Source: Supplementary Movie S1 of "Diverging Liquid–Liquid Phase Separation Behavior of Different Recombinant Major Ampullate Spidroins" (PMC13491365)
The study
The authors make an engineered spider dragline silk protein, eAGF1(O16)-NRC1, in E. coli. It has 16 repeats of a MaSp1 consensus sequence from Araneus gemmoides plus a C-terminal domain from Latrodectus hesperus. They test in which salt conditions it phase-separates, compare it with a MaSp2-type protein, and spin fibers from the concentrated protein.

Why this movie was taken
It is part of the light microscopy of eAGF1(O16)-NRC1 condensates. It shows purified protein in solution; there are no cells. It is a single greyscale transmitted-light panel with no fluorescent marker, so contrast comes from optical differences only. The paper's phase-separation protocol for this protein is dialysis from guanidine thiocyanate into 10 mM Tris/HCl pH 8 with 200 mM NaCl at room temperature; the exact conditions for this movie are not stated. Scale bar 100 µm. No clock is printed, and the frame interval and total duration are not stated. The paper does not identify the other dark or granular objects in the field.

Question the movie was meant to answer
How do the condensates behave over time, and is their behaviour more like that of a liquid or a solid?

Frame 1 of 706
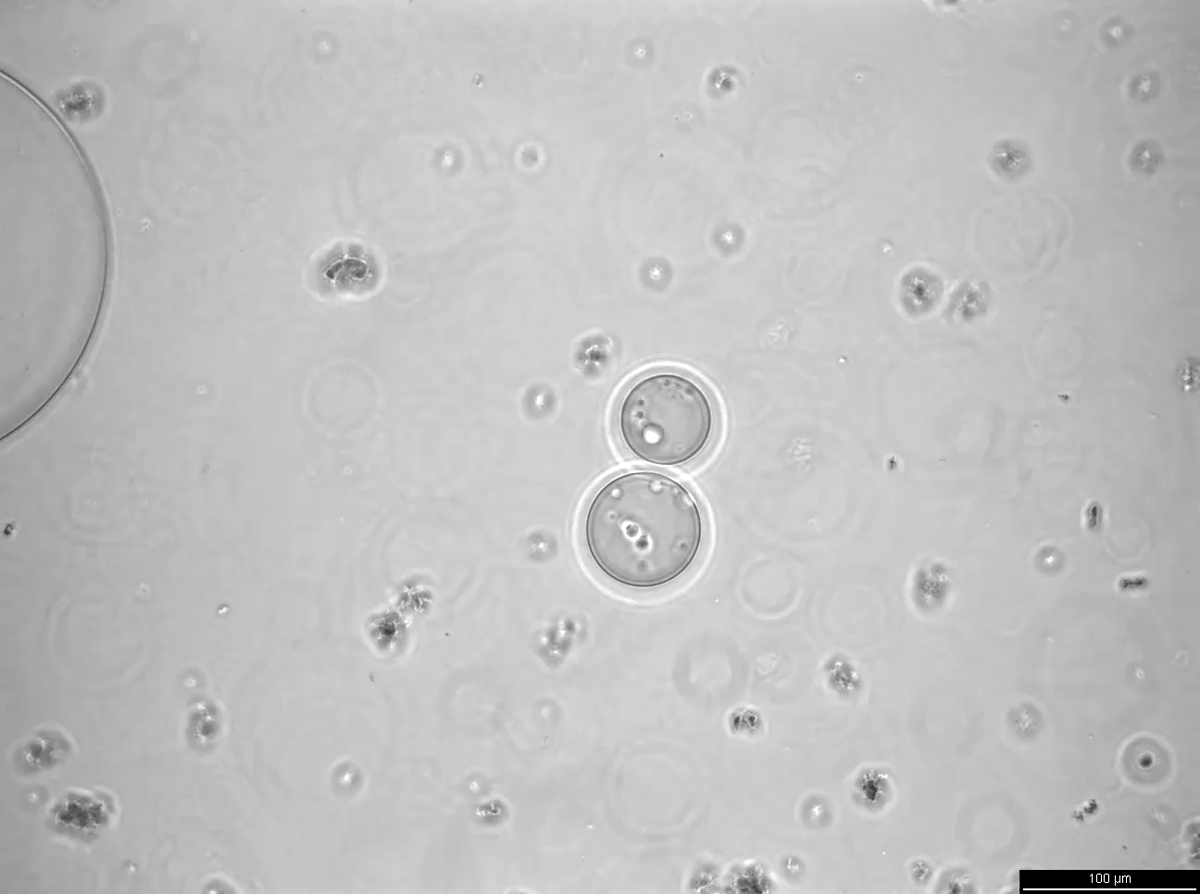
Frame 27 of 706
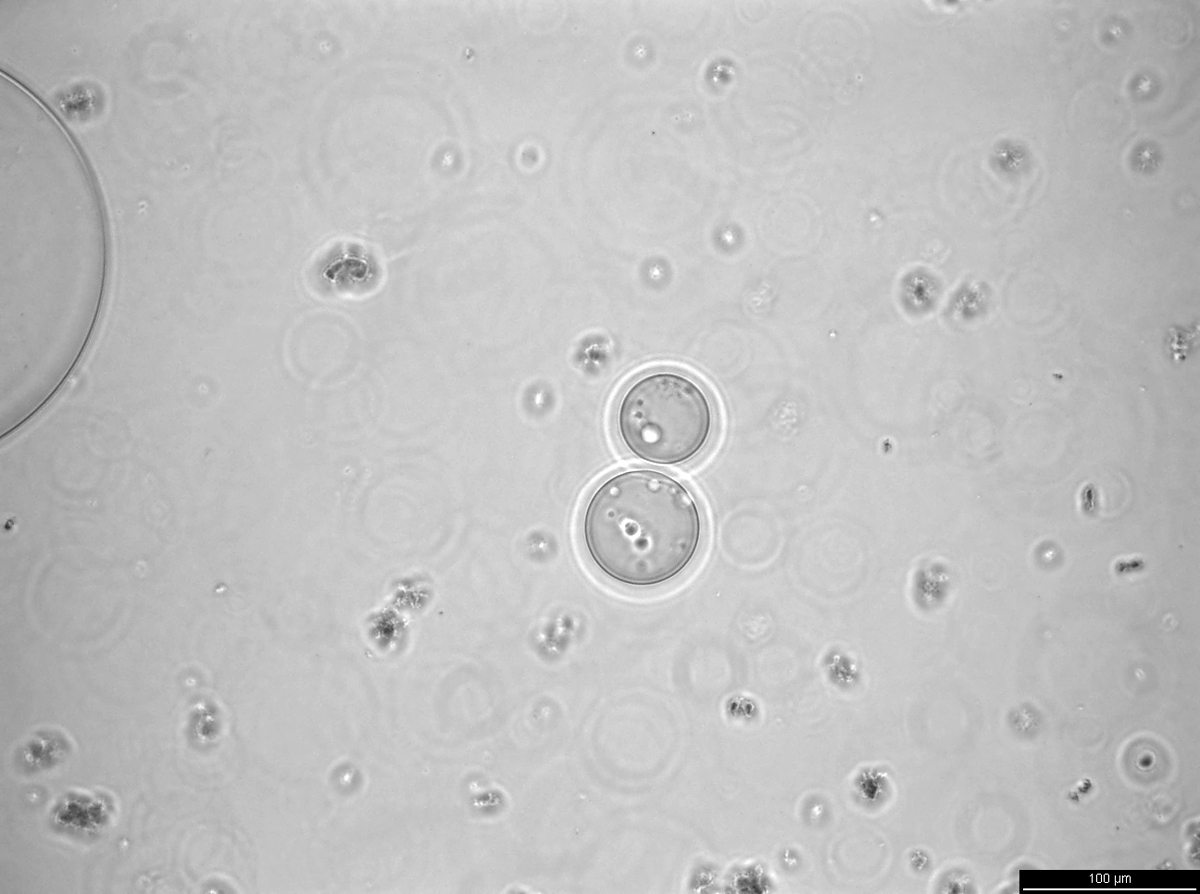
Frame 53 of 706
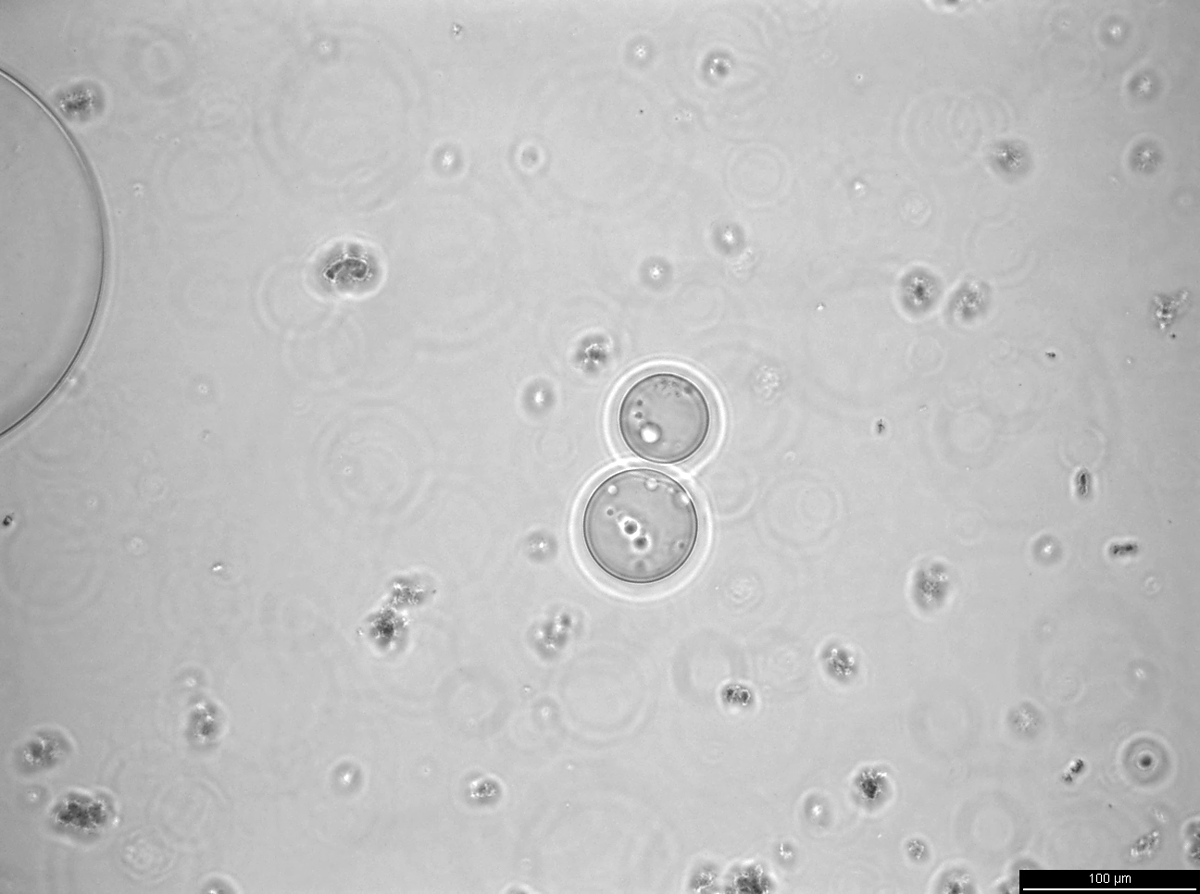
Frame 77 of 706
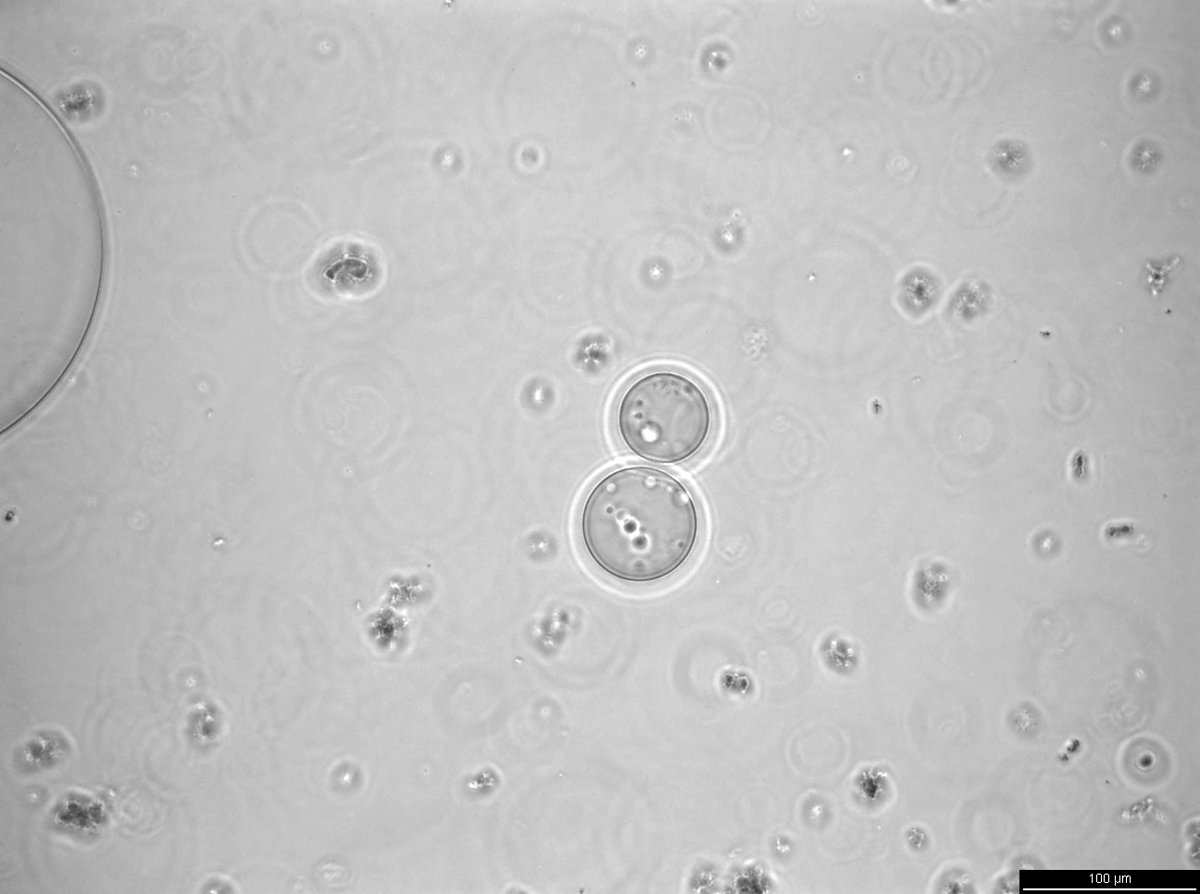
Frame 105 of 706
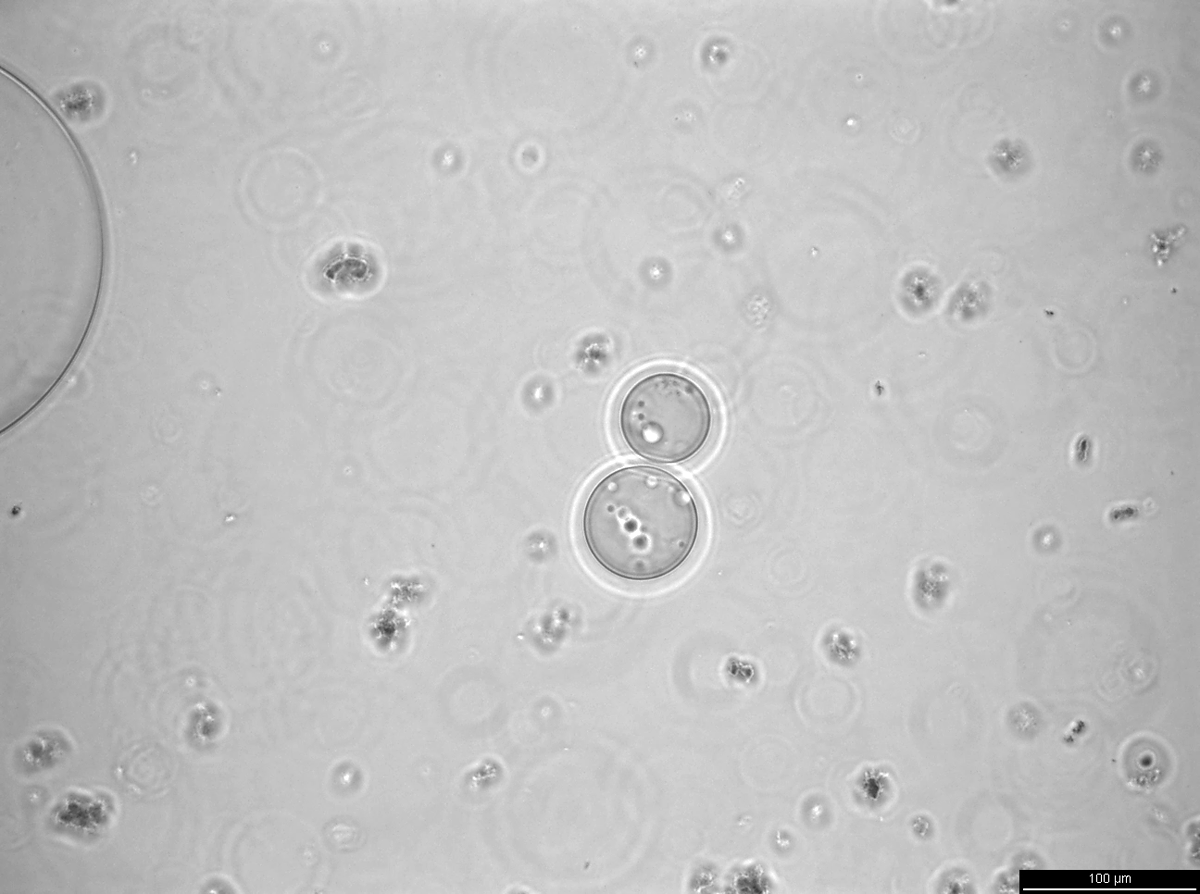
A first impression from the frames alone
Inclusions right beside the interface survive contact, fusion and rounding without bursting outward. Seen: a bright inclusion near the right rim of the larger droplet stays there from the start, rides the moving boundary through neck filling (337-381), and is still at the rim at 705. A row of small inclusions along the top edge also persists. Geometry: in a sphere, a body projecting onto the equatorial rim must be close to the surface in three dimensions, so only a thin protein-rich layer separates it from the outside solution. If these are dilute-phase pockets, that layer should be able to drain and open. The outer pair fused within tens of frames of apparent contact, yet these films last hundreds. This suggests a stabilised inner film, strong asymmetry between inner and outer interfaces, slow drainage, or inclusions that are not dilute phase.

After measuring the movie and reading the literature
Pockets near a silk droplet's edge persist
In one movie of merging spider-silk protein droplets, none of eight tracked internal pockets opened suddenly to the outside, but the images cannot show that only a thin film held them in.

Film thickness, depth and composition, the three things the first reader's argument needs, cannot be measured here; my one attempt at depth failed. What follows concerns one droplet pair and one fusion.

When this silk protein separates from salt solution it forms dense liquid droplets containing small round pockets. The first reader noted pockets beside the edge that never open outward, and inferred an unusually durable film.

Persistence is real for the pockets that can be followed. A detector of sudden local change finds the outer rupture at frames 315-321 and no comparable event in 0 of 8 pockets. Seven of the eight were tested only after fusion. One pocket, D1, gave a weaker peak near 679-691 but remains at 705, and several pockets peak there together. The right-flank pocket and one top-edge spot can be followed from 1 to 705; the rest of the early row of 6-8 spots cannot.

The right-flank pocket does not stay at the rim. Its position falls from 0.99 to 0.79 of droplet radius, and the gap from its outline to the rim reaches 5.9-7.2 px (3.4-4.2 µm) at the end. Before fusion the outline projects past the rim, impossible for a sphere inside a droplet, so focus or refraction distorts it and no film thickness can be read.

Other pockets go the opposite way. D1 and D2 move outward, to 0.83 and 0.94 of the radius, and D2 and a bottom pocket overlap the rim in projection without sudden opening. The bottom one fades, fate unknown. These cases keep a thin film possible.

The comparison with outer fusion holds in part. The droplets closed from 7 µm to about 1.6 µm over 260 frames, then ruptured after about 50 frames of apparent contact. At the right-flank pocket's late gap, they too were about 160 frames from merging. The films also differ: dense protein around a pocket, thin buffer between droplets, so slower drainage inside is expected (inference).

The simplest account is ordinary dilute-phase vacuoles. The nearest paper opened, PMC9908939, describes trapped dilute droplets that fuse outward with surface properties like the outer interface. In DNA droplets, vacuoles pop at the interface (PMC10275875). Only the instance in a MaSp1 condensate is new.

The source paper's text reports droplet fusion and, in the passages read, no pockets. Figure 2D could not be opened despite repeated attempts. Confocal stacks with a soluble dye would decide.

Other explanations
1. Thin, slowly draining film (about 20%). For: projected overlap of R before fusion and of D2 and the bottom pocket after it. Against: overlap past the rim is itself a sign of a distorted outline; depth unknown. Needs no novelty: the inner film is dense protein phase, the outer one dilute buffer, so slower drainage is expected (inference).
2. Stabilised inner interface or inner/outer asymmetry (about 5%). For: FUS-ERG/DNA hollow condensates have distinct inner and outer surfaces (PMC12594852). Against: nothing here measures interfaces.
3. Pockets are not dilute phase (about 6%). For: bright and dark classes. Against: round outlines; the large pocket B is stretched in frames 329-381 and round later. Bright or dark look can come from focus depth (established optics).
4. R lies behind or on the droplet (about 4%). For: early outline beyond the rim. Against: later wholly inside and carried along through fusion.

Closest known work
Nearest: PMC9908939 (opened, passages). Dilute droplets trapped in condensates after fast composition change; larger condensates hold more; they fuse with each other and with the outer phase, and their number falls with time; inner and outer surface tensions are very similar. Same: several round pockets in large liquid condensates, in a protocol with composition change. Differs: poly-rA/PEG, labelled, outward fusion seen. Left as new here: only the instance in a MaSp1 condensate.
PMC10275875 (opened, passages): enzyme-driven vacuoles in DNA droplets pop on reaching the interface. Differs: active growth, clear popping.
PMC12594852 (opened, passages): hollow FUS-ERG/DNA condensates with unlike surfaces. Differs: two components.
PMC10311596 (opened, keyword): spidroin LLPS, no match for vacuole, hollow, fusion or inclusion. PMC9364312, PMC12394569 (opened, keyword): no passage on pocket survival.

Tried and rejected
Rigid-rotation depth from 10 tracks: free-offset rms 0.80 px with 14 parameters for 20 values; fixed-centre rms 1.51 px against a shuffled 5th percentile of 1.46. Failed, not used. Bright-spot centroid as R's position: biased to the rim, outline fits used instead. Gradient outline fits: unstable for R and D2. Automatic spot count after 431: picks up rim texture. T2 backward track before 411 jumped, replaced by the forward match. T1 before 431: tracks disagree. Debris contrast as focus control: one patch changed from about 10 to 20, inconclusive. Bottom pocket as outward burst: fades slowly, undecided.

